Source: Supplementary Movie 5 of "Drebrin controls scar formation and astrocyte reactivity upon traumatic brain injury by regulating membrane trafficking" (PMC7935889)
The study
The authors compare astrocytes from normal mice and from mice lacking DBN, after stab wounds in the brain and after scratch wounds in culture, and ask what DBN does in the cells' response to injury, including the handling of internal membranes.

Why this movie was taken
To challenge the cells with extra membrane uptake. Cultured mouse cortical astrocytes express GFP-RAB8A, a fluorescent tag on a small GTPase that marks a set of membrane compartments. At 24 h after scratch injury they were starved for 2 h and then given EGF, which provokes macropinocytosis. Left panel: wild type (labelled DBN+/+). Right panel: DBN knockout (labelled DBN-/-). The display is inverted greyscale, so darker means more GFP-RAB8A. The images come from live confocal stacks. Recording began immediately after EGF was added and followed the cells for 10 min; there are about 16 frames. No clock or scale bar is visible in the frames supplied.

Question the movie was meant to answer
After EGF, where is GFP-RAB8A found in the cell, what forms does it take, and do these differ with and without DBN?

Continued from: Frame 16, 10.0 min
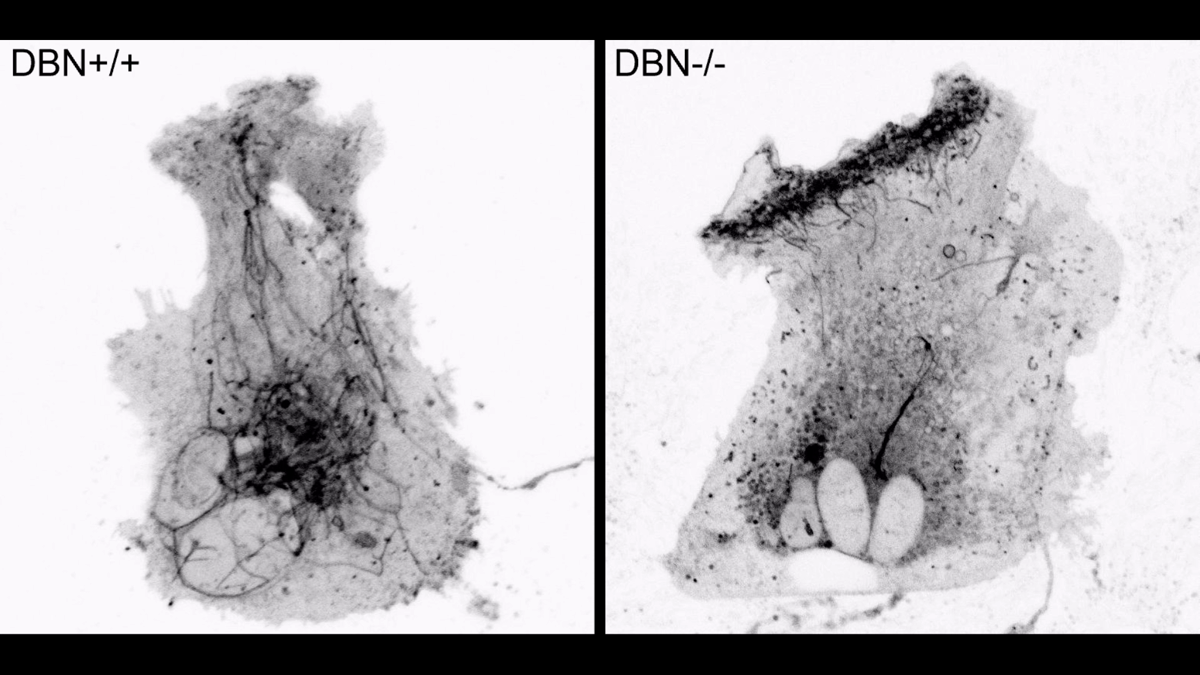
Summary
RAB8A marks recycling membranes that, in other cells, include a tubular compartment returning receptors to the surface (PMC6442034). EGF should add load through macropinocytosis. In the wild-type astrocyte, a hub beside the nuclei persists for 10 min, but its dense part shrinks by almost half after 2.7 min while the tubules around it keep rebuilding. At the protrusion's tip, puncta gather into a row by 2.7 min and give way to long tubules by 5.3. A mesh near the margin appears by 2.7 min and fades by 4.0. A fan refills the same flank at 5.3 and is largely gone by 6.7. Tubules arch over one nucleus by 6.7 min and follow the other by 9.3. Turnover thus maintains the network, probably through motor pulling, scission and retraction.

The knockout astrocyte keeps RAB8A mainly in a band behind one ruffling or blebbing edge. Between about 4 and 8.7 min the band grows roughly 1.5 times wider, its share of the cell's signal rises from about 9% to 14%, and it sprouts inward tubules. Pale lobes repeatedly swell and collapse. A round profile moves in from the margin between 2.7 and 4.7 min, and a larger vacuole-like profile opens beside the band at 5.3 and collapses by 6.7. Closure is never resolved. One perinuclear tubule and scattered puncta persist, but no cell-wide network forms.

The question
Partly answered. With DBN, GFP-RAB8A occupies a perinuclear hub and long, branching tubules reaching the protrusion, margins and nuclear surroundings (0.0, 5.3, 10.0 min). Without DBN, it occupies a peripheral band of puncta and short tubules, scattered puncta, rings, unstable vacuole-like profiles and isolated longer tubules (0.0, 5.3, 8.0, 10.0 min). The difference is already present at 0.0 min, so EGF need not cause it. The study's other recording of a wild-type and knockout pair, with no EGF treatment stated, also shows many tubules against few; that knockout cell has short, comb-like tubules but no comparable thick band. DBN is not strictly required for tubulation: knockout cells form long tubules after cytochalasin D or the Arp2/3 inhibitor CK-666 in another recording. With one EGF-treated cell per genotype here, no pre-EGF baseline and no cargo marker, the movie cannot establish generality, EGF dependence or altered uptake.

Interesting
1. The knockout's band widens and darkens as the vacuole-like profile beside it collapses, then sprouts a comb of inward tubules. Membrane may be taken up or delivered there faster than it is cleared. The accumulation is clear, the cause uncertain; flattening could contribute. Dextran pulse-chase, with RAB8A photoactivated in the band, would test it; CK-666 would test whether branched actin holds tubules back.

2. Wild-type tubules increasingly outline the nuclei between 6.7 and 10.0 min. They could follow perinuclear microtubules, or RAB8A could mark nuclear-envelope or ER membrane. A faint even rim was there from the start, but the later outline is kinked and branched, so I favour tubules with moderate confidence; lamin, ER and microtubule markers with brief nocodazole would distinguish these.

3. Two touching rings in the knockout diverge. One gains RAB8A steadily from about 6 min, its rim about four times stronger by 10.0 min and its diameter about 15% smaller, while the other fades after 8.7 min. Shrinkage cannot account for that rise, so late RAB8A recruitment to a maturing vacuole is likely, with moderate confidence; a local focus change could contribute. Dextran added with EGF, plus EEA1 and LAMP1 staining, would show their origin and maturity.

